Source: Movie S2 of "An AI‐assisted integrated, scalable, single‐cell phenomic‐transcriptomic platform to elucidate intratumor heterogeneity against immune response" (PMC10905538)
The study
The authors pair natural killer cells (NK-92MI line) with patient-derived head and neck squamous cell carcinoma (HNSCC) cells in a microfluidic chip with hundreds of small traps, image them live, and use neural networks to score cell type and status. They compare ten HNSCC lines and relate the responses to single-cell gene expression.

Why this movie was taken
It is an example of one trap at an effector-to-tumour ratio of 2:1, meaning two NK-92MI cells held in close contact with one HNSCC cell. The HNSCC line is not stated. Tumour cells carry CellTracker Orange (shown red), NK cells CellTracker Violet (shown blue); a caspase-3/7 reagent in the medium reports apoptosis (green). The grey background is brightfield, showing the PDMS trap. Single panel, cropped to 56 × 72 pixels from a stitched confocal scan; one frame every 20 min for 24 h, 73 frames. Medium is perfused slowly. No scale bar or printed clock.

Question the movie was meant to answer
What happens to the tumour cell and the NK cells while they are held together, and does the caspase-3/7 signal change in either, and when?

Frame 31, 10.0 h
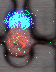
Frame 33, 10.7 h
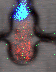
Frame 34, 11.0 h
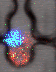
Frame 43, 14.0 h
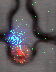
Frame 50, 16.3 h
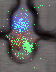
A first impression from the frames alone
Tumour cell condenses about four hours before clear caspase-3/7 activation. The target withdraws into the pocket at 11.0-11.3 h. By about 12.7 h it is a small rounded body with a sharp dark upper edge (visible at 12.3-13.0 h), and it stays small until a reporter cluster appears at 15.7 h. Apoptotic volume decrease is known to precede caspase activation, but usually by a shorter time. The long gap could mean sublethal perforin damage, a stalled or slow death-receptor programme, or commitment to death by a caspase-independent route with caspases following late. Compression or tilt into the pocket is the main rival. A label-free size readout might predict death hours before the reporter.

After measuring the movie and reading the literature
Tumour cell shrinks before its caspase signal rises
In one trap, a tumour cell held against natural killer cells shrank in outline over about an hour and its caspase-3/7 dye began to rise two to three hours later, but a shared imaging or medium event could explain part of the darkening that came in between.

What cannot be tested comes first. There is no depth information, no surviving target and no pathway reporter, so volume, prediction of death and mechanism are all open.

In one trap of three, a tumour cell loses outline area abruptly and later lights up for caspase-3/7. Around 10.7 h only one NK cell remains in view and the target stretches downward. Its outline falls from about 704 to 440 pixels by 12.0 h and about 385 by 13.0 h; a threshold tied to each frame's own dye level gives a 45% fall. Against the smaller outline of 2-5.7 h the fall is only about 30%, because area drifted earlier without death. Integrated dye also fell 38%, so outline is not volume.

The body then turns dark and sharp-edged, darkest at 13.0-13.3 h, and lightens afterwards. Sitting in the pocket at 6.0-6.7 h produced neither change, wall edges and PDMS texture were steady, and the NK cell did not darken.

The reporter starts earlier than the first reader thought: a step at 13.67 h, clear elevation at 14.33 h, and a conspicuous cluster at 15.7-16.3 h. The lag from the area midpoint is 2.3-3.0 h to first rise; four and a half hours applies only to the cluster.

The strongest evidence against a cell-specific programme is timing. The 3:1 trap is darkest at nearly the same clock time and its green steps up at the identical frame. The two movies share background fluctuations that the 1:1 movie does not, so they were probably scanned together. A common focus or medium event could therefore contribute to the darkening and first green rise, though the main trap's shrinkage began before the shared dark window. The 3:1 movie is not an independent repeat, and the 1:1 trap has no comparable dark stage before its abrupt green at 4.67 h.

The source passages, figures and supplement I read do not report size, darkening or this lag. Shrinkage before caspase-3/7 is known in single cells and in receptor-induced apoptosis; NK92-killed HeLa cells showed the opposite, minutes-scale order.

My inference is ordinary apoptotic shrinkage plus weak early reporter signal. What is new is one NK-attacked head-and-neck tumour cell with a measured lag. The proposed perforin, death-receptor and caspase-independent routes are untested.

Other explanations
Not mutually exclusive.
1. Low caspase activity already present at 11-13 h, below what a thresholded, speckled overlay shows: 45%. For: green rises gradually from 13.67 h; before that it scatters between 2.4 and 6.5% during 11-13.3 h, against 2.7% early. Against: the clear step is later. Untested, needs raw green data.
2. Chip-wide event (focus, illumination or medium) giving or exaggerating the darkening and the first green step: 30%. For: same clock time in 2:1 and 3:1 traps, shared red-background fluctuations, slight wall darkening in the 3:1 trap, 0.163 to 0.136. Background red was somewhat lower at 12.0-13.7 h in both traps (4.59 against 4.79; 4.54 against 4.94; permutation p 0.10 and 0.02), though not extreme (rank 23 and 17 of 62 windows). Against: walls, PDMS texture and background green steady, NK cell not darkened in the main trap, and the main-trap area fell from 11.0 h, before the shared dark window.
3. Tilt, compression or z-displacement: 20%. For: single 2D scan and an open gap beneath the trap; red falls with area. Against: the earlier pocket visit.
4. Slow death-receptor programme: 20%. For: slow FasL killing exists. Against: NK92-MI killed mainly with granzyme-B signal in that study, and the source paper found death-receptor expression too low to affect response much. Untested here.
5. Sublethal perforin damage or caspase-independent commitment: 10%. For: red loss. Against: red declines in all three movies, also while cells are alive. Untested here.

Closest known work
Nearest: PMC2956638 (opened). Single pressure-stressed RGC-5 cells: body shrinkage precedes significant caspase-3/7 signal, with poorly correlated timing. Same order and same kind of readout; differs in stimulus, cell type and numbers. Left as new here: one NK-attacked HNSCC cell, with a 2.3-3.0 h lag to first rise.
PMC3901126 (opened): apoptotic volume decrease precedes caspase-3, -8, -9; early phase caspase-independent. Same principle, no killer cells.
PMC6092488 (opened): NK92 killing of HeLa; caspase-3 activity about 10 min before death scored by rounding and shrinkage. Same effector family, opposite order, different reporter.
PMC5216932 (opened): slow FasL versus rapid granule killing, including NK92-MI; no shrink-to-reporter lag found in passages read.
PMC10563152 (opened): label-free apoptotic-body detection in immune-target nanowells; Annexin V called late and inconsistent. Same label-free idea, different feature and marker.
PMC5562680 (opened): NK-92MI on MCF7 in microwells; death scored by dye loss.

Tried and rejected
- The 3:1 trap as an independent repeat: withdrawn, same clock time and shared background fluctuations.
- Crop jitter and background-brightness jumps as proof of separate chips: uncorrelated, but each crop is positioned separately, so this cannot show separate chips; a check points the other way.
- Pocket position alone: does not reproduce the change at 6.0-6.7 h.
- Simple focus drift: not seen in walls or texture, but not excluded for cells at another height.
- Fixed red threshold as the only area measure: replaced by a plateau-relative one, same direction.
- Dye concentration as proof of water loss: rejected, total red fell.
- Fixed-threshold areas after 16 h: not interpreted, green displaces the red mask.
- 1:1 change point at frame 8 reflects rising background; the real jump is frame 15.

